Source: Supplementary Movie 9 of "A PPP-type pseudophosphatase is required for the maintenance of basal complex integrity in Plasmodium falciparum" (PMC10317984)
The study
The authors study how the malaria parasite Plasmodium falciparum, growing inside human red blood cells, divides one multinucleate parent (a schizont) into many daughter cells in a step called segmentation. They focus on the basal complex, a ring structure associated with each forming daughter cell, and on one of its proteins, PfPPP8.

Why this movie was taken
It follows a younger living schizont, about 40 h after invasion when imaging starts, as an additional replicate to compare two proteins over time. No knockdown is applied. PfCINCH, a known basal complex protein, is fused to mNeonGreen (green); PfPPP8 is fused to mCherry (magenta). Three panels show the same 3D rendering: left, both colours; middle, green alone; right, magenta alone. Confocal stacks were taken every 20 min; the text says such early parasites were imaged over 9 h. Each panel has a clock at its top right and a scale bar at its bottom right, but these are hard to read. The rendered viewpoint may change, so apparent tilt need not be parasite movement.

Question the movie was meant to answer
How do the arrangement and brightness of the two proteins behave over time in a schizont filmed from early segmentation?

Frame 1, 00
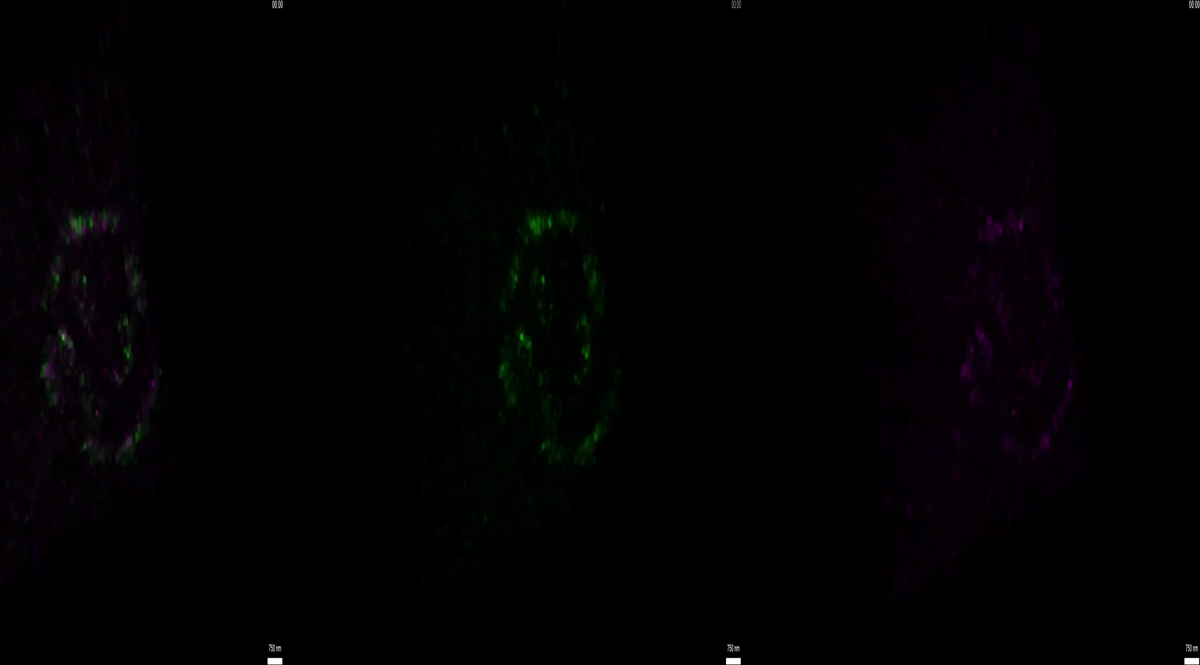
The cell is a Plasmodium falciparum schizont, a parasite that has replicated its nuclei in a shared cytoplasm inside a red blood cell and must now divide that cytoplasm among daughter merozoites. From other work, each daughter is built from its apical end, near the parasite surface. An inner membrane complex and the plasma membrane extend around a nucleus and organelles, and the basal complex rides at the leading edge. This ring starts small, widens as the daughter grows, then narrows toward the end that will be pinched off. PfCINCH marks the ring. PfPPP8 resembles a protein phosphatase, and filming both without knockdown asks whether it accumulates and moves with PfCINCH throughout.

At this point the parasite appears to be beginning segmentation. PfCINCH lies in many small patches, mostly around the schizont's periphery with a few deeper inside, as expected if several nascent basal complexes sit near the surface. Most are too small or too obliquely viewed to resolve as rings, so their stage is inferred partly from the 40 h age. PfPPP8 traces much of the same outline but is barely above background, with partial overlap. It may be less abundant or recruited later, though tag brightness and display scaling prevent direct comparison between the proteins.

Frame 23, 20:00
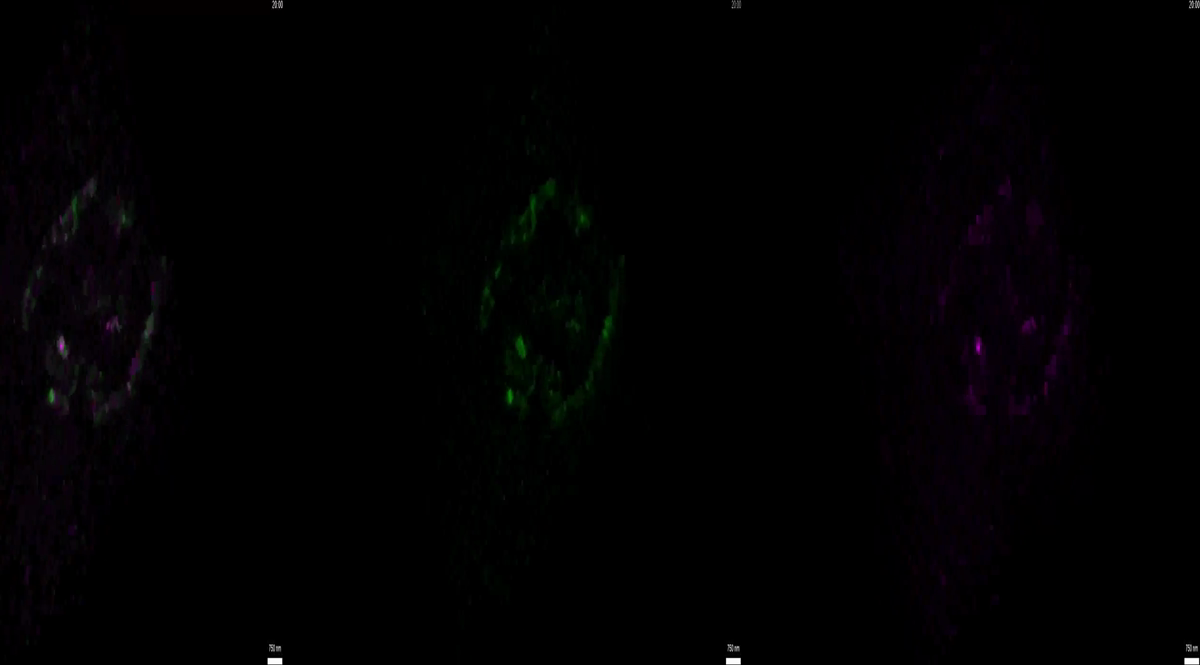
Over these 20 minutes the nascent basal complexes have probably begun to enlarge. PfCINCH has gone from many separate small dots to fewer, longer patches: short bars and near-continuous arcs along the schizont's periphery, plus two compact bright patches on one side. Bars of this kind would fit small rings seen edge-on, widening as the membrane scaffold of each daughter extends, but no open ring is resolved. The rearrangement appears in a single step between stacks, so individual dots cannot be traced into patches, and a shift or rotation of the parasite between stacks could contribute.

PfPPP8 remains faint along the same outline but now has two brighter foci inside it. One overlaps or adjoins a PfCINCH patch, suggesting shared basal complexes, while the other has little matching PfCINCH. These may be local accumulations, perhaps early recruitment, but there is no general rise in PfPPP8, and PfCINCH is not clearly brighter overall either.

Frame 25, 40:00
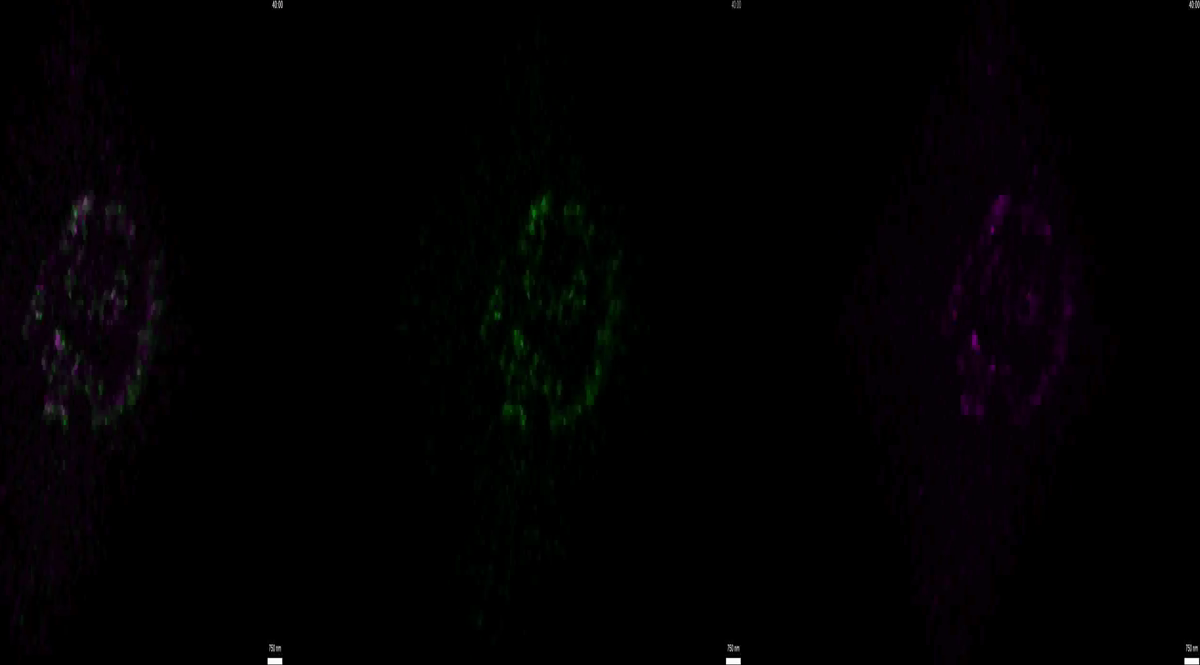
The schizont still looks to be in early segmentation, with many small basal complexes spread through it. PfCINCH is again mostly discrete puncta. The two compact patches on one side have given way to a cluster of small dots, and more dots now appear in the interior, several loosely encircling a dark gap. That circle is broad relative to the cell, so it is more likely several complexes around a nucleus or other unlabelled region than one open ring. Because the long bars did not persist, my earlier reading of them as ring enlargement is weakened; cell rotation or sampling may explain much of that change.

PfPPP8 now follows the schizont's periphery more continuously and overlaps PfCINCH in several places, notably at one end. Its brightest focus persists beside the PfCINCH cluster, while the inner one has faded. This fits PfPPP8 being present at some early basal complexes, but it remains dim, and the background haze is also stronger, so increased recruitment is not established.

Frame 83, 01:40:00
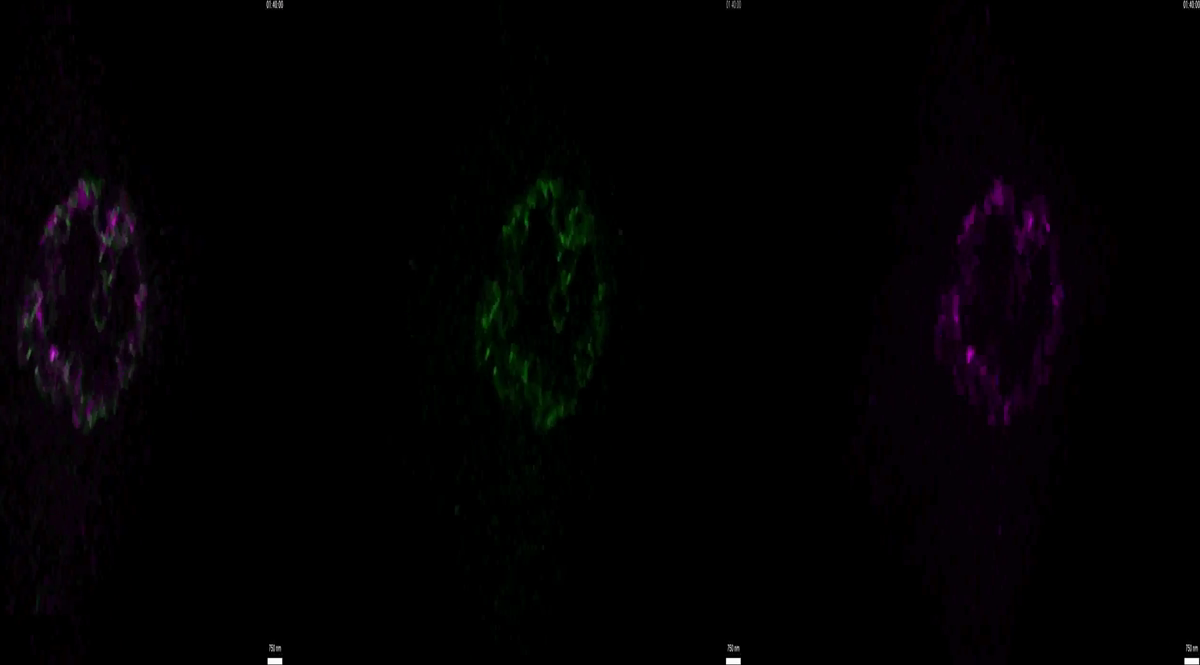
The parasite is probably moving further into segmentation, with PfPPP8 building up at the developing basal complexes. Over this hour PfPPP8 goes from a dim outline to bright patches around the schizont's periphery, mostly alongside PfCINCH. The rise is gradual and the surrounding haze does not brighten with it, so the caution in my last note can now be relaxed: recruitment, or new synthesis followed by incorporation, is likely. PfCINCH brightens little, suggesting that it was assembled before PfPPP8 reached this level.

PfCINCH has also reorganised from scattered puncta into short bars and arcs, and a narrow inner loop now joins a strand reaching in from the periphery. A small loop was already visible partway through the hour, so an opening basal complex is plausible, though its elongation may partly reflect axial blur or viewing angle. PfPPP8 is weak there, and bright patches of the two proteins often adjoin rather than coincide. They may occupy different parts of the complex, but channel offset could also explain this.

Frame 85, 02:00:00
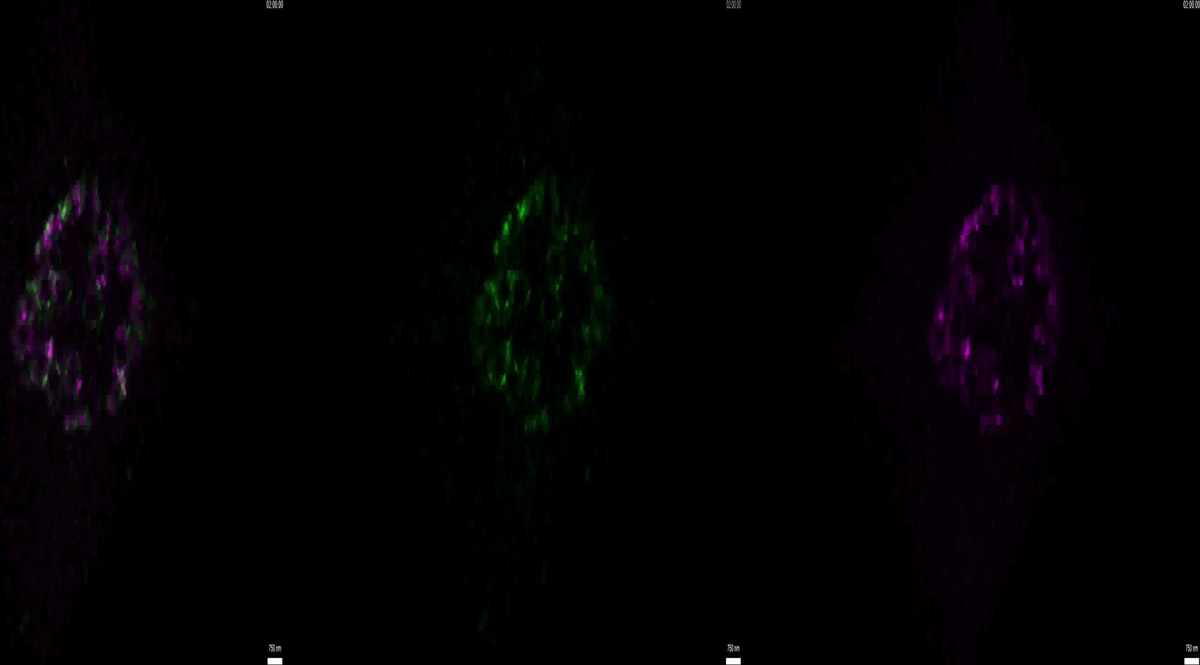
The basal complexes now look more like separate small rings, as expected if each nascent daughter carries its own and these are widening. Along one flank, PfCINCH forms a small open loop with a dark centre, and PfPPP8 lies on part of the same outline. Just below it, PfPPP8 borders another small gap, with fainter PfCINCH. These are the best candidate rings so far, and they suggest that PfPPP8 is being built into the ring itself, although its signal is still uneven around them.

Both proteins also gain a little in this one step, with the viewpoint nearly unchanged: the brightest PfCINCH by about a fifth, PfPPP8 by less than a tenth. Continued loading of both is the simplest reading, but gains this small could come from rings turning. The inner PfCINCH loop is fainter and its strand to the periphery has broken into pieces, so that strand was probably neighbouring complexes lined up rather than one structure. The whole pattern changes between two stacks, so rotation of the parasite may have turned some rings face-on.

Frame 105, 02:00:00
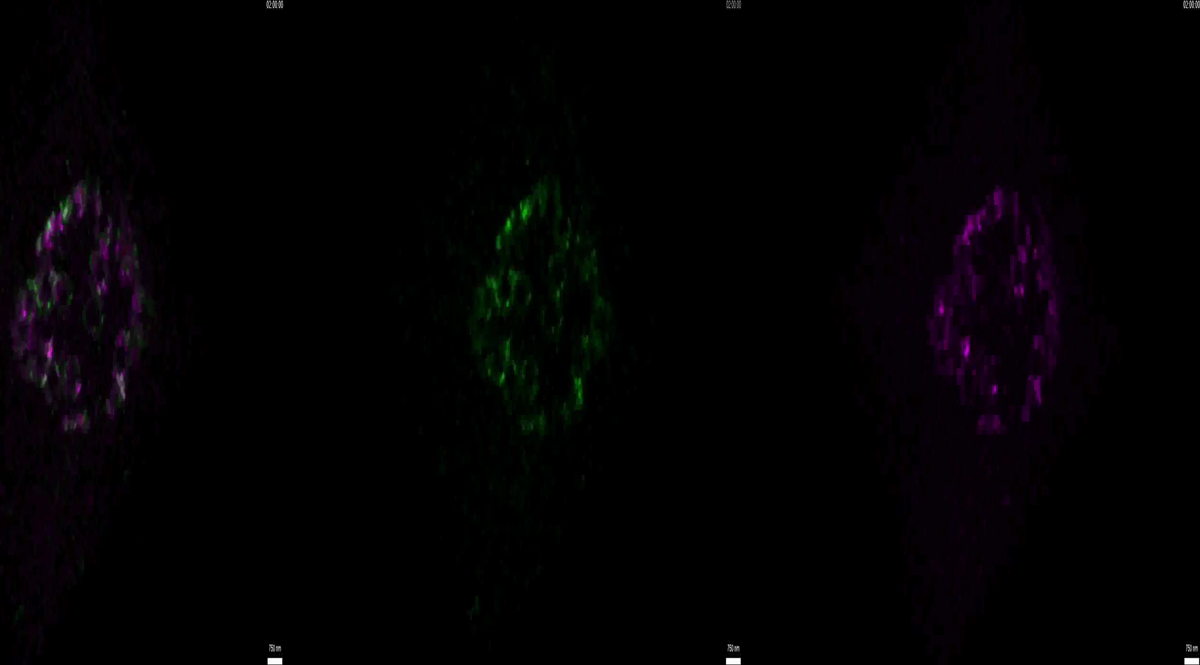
The schizont has not visibly advanced: the clock still reads 02:00, so this is the same confocal stack, apparently redrawn from a slightly different angle, and the small differences carry no information about growth or recruitment.

The renewed view does help judge the rings. The PfCINCH loop on the flank keeps its dark centre, with PfPPP8 still along part of its outline, and the PfPPP8-bordered gap below it also persists. This modestly supports open basal complexes over chance alignments of dots, though it is not an independent measurement. The inner loop also remains a thin PfCINCH outline with almost no PfPPP8. If it is a basal complex, PfPPP8 loading may differ between daughters, or the signal there may simply be too weak to detect.

Several patches of both proteins look brighter or dimmer without any time passing, so patch-by-patch brightness changes in my earlier notes deserve less weight than the broad PfPPP8 rise.

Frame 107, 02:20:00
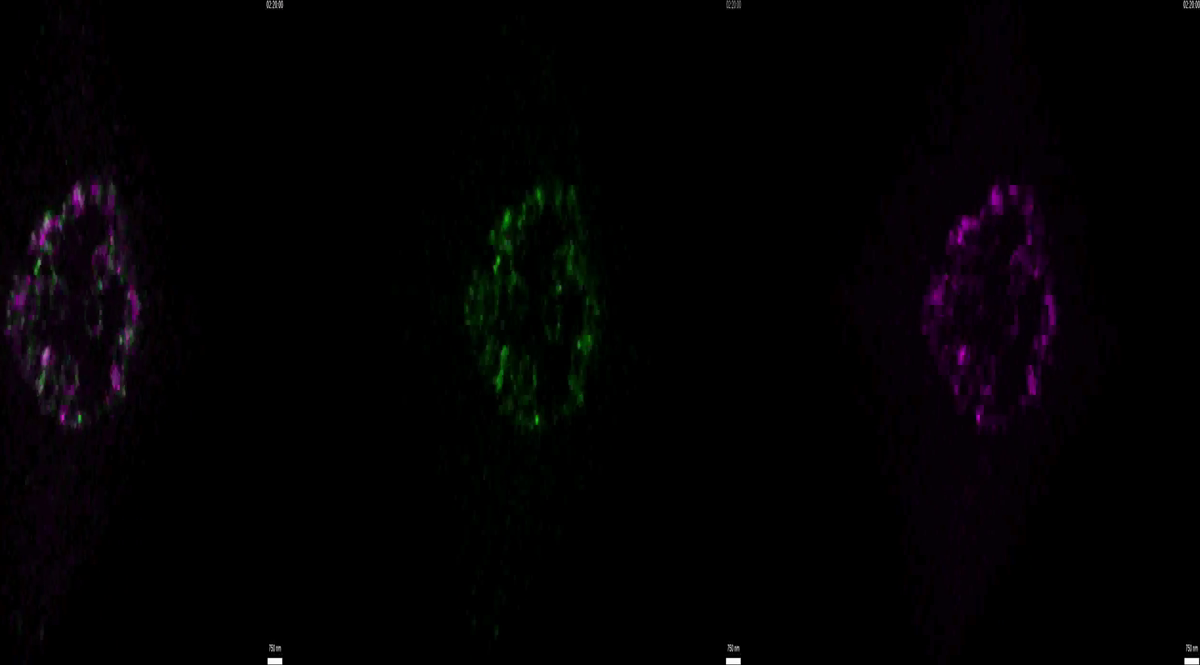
The basal complexes appear to be gaining PfPPP8 while staying arranged as small rings and arcs near the schizont's surface. In this single step, with the viewpoint almost unchanged, the brightest PfPPP8 rises by nearly a third and brightens along most of the periphery, most strongly at one end and along the flank opposite the earlier candidate rings. The haze outside the parasite does not change, so further recruitment or synthesis is more likely than redistribution alone. PfCINCH rises as well, by about a sixth, and spreads more evenly around the edge, so the rings seem to be loading both proteins together, with PfPPP8 rising faster. A roll of the parasite may explain where individual patches appear or fade.

The inner PfCINCH loop keeps its place and dark centre in a new stack, which supports a real, stable structure. Faint PfPPP8 now seems to touch its outline, weakening my suggestion that this loop lacks the protein, though the signal is near background. The flank loop is no longer clearly open. Closure within 20 minutes seems unlikely this early, so it has probably turned or left the plane of view.

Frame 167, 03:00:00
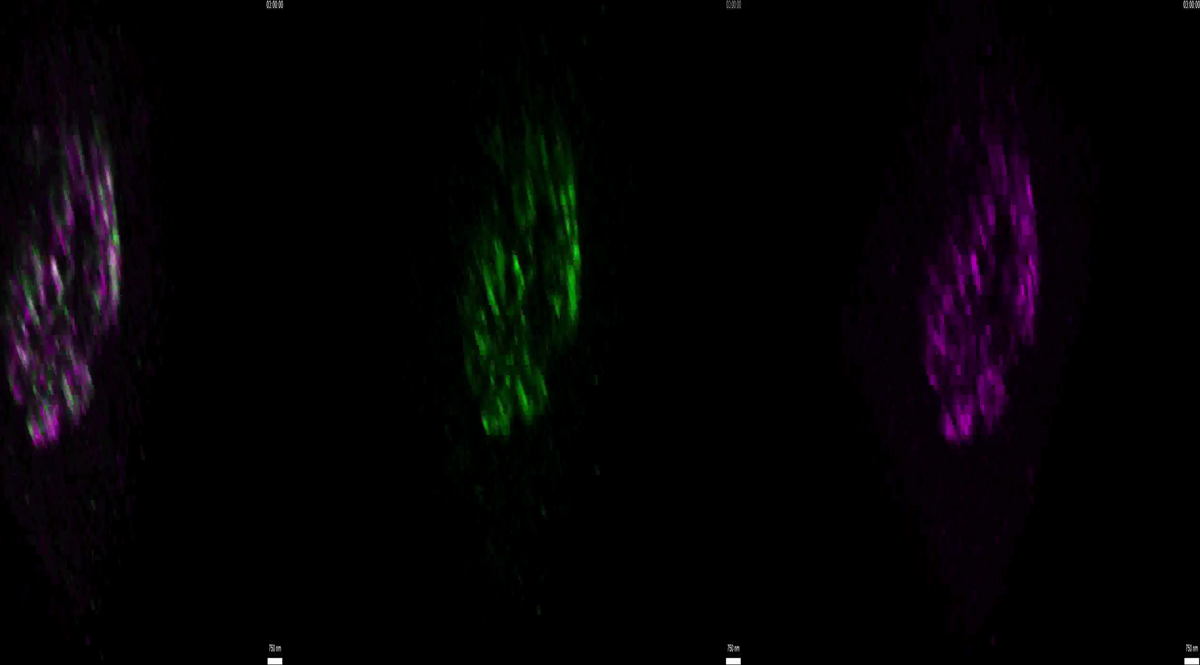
The schizont's basal complexes have probably widened into a set of distinct rings, one for each of several forming daughters. Partway through this interval, before the view tilts, PfCINCH outlines several open loops with dark centres along the flank, near one end and in the interior, and PfPPP8 lies on parts of many of the same outlines. This strengthens the case that both proteins build one shared structure. The reappearance of open loops on the flank also fits my suggestion that the earlier one was lost from view rather than closed.

The long parallel streaks now running through both proteins are most likely axial blur exposed by the tilted view, not stretching of the rings or of the parasite. Even so, near one end PfPPP8 still surrounds a dark centre, consistent with a ring. Both proteins look brighter and overlap more, but superimposed signal in this view could produce that, so further recruitment cannot be concluded.

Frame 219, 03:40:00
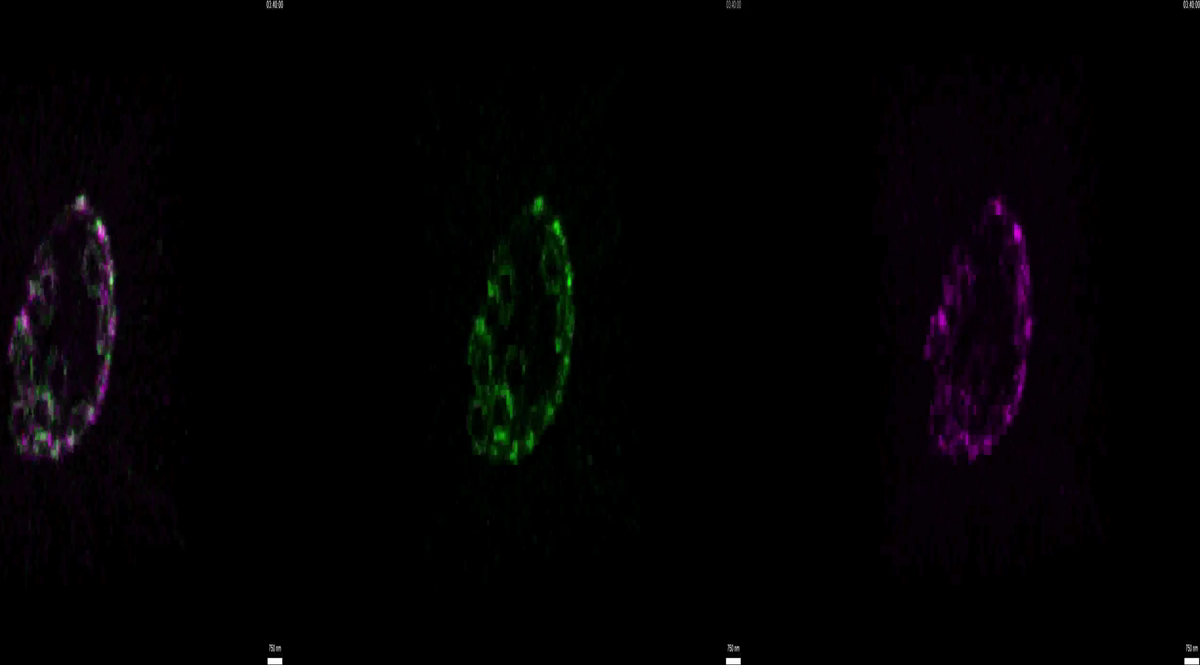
The schizont now carries many well-opened basal complexes around a largely unlabelled interior, as expected if its daughters are growing inward from the surface and their rings have widened with them. PfCINCH outlines several separate loops with dark centres, just inside both flanks and clustered at one end, while the beaded rim is probably more rings seen edge-on. The empty middle likely holds nuclei and cytoplasm not yet enclosed, though neither is labelled. These loops are clearer and more numerous than the candidates at 02:00, so some widening is likely, but the view has also turned back and no single ring can be followed through the tilt.

PfPPP8 stays with PfCINCH along the rim and at many loops, but is fainter and patchier on the inner ones. The long streaks vanished with the tilt, confirming them as axial blur, and much of the extra brightness at 03:00 went with them. Not all of it did: compared with the last untilted stack at 02:40, the brightest PfCINCH is still about a third higher, whereas PfPPP8 is little changed. PfCINCH is therefore probably still being added as the rings grow, though the views do not match exactly. No ring is clearly narrowing yet.

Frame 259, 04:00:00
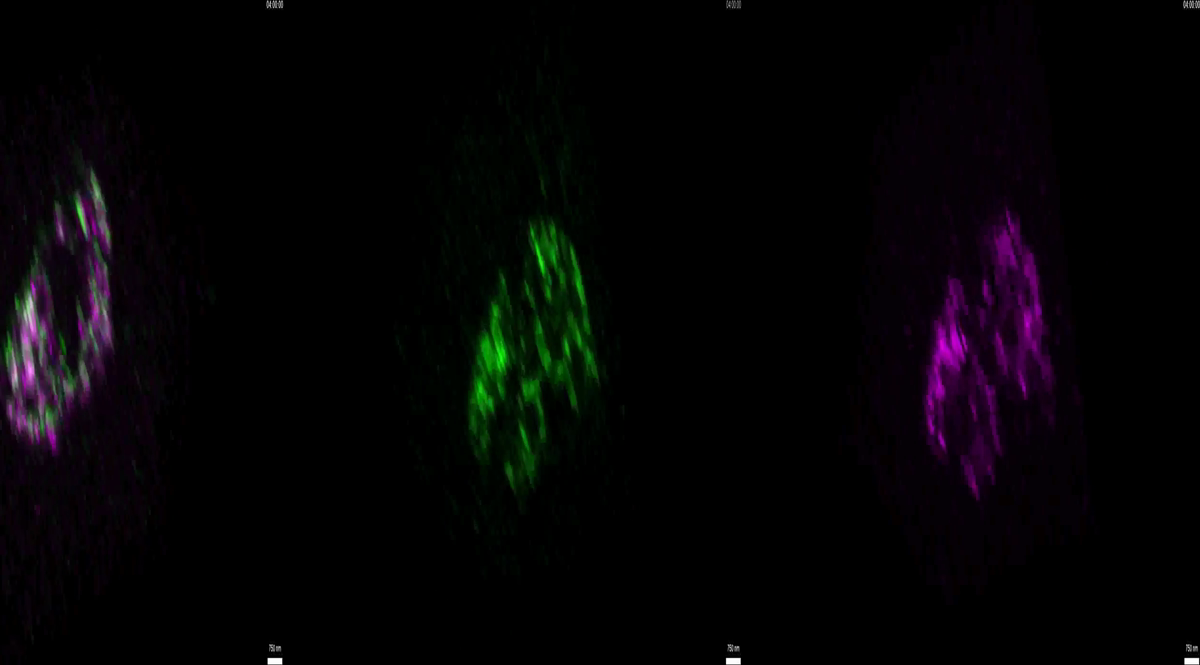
The schizont appears to be holding its set of open basal complexes, with little sign of a new stage in these 20 minutes. In the new stack, before the view tilts, PfCINCH and PfPPP8 still line the periphery around an unlabelled interior. One loop just inside a flank also keeps its dark centre at about the same size, so this complex is probably neither widening quickly nor narrowing yet.

On the opposite flank, the separate loops have given way to a smoother, brighter line in which the two proteins overlap strongly. Several rings turned edge-on would look like this, and a slight roll of the parasite is more likely than their fusion or closure. Local recruitment is possible, but PfPPP8 does not rise around the whole rim.

The later parallel streaks again come from axial blur in the tilted view. The labelled material still surrounds a dark core there, which supports a shell of basal complexes near the surface, with much of the parasite's interior probably not yet partitioned.

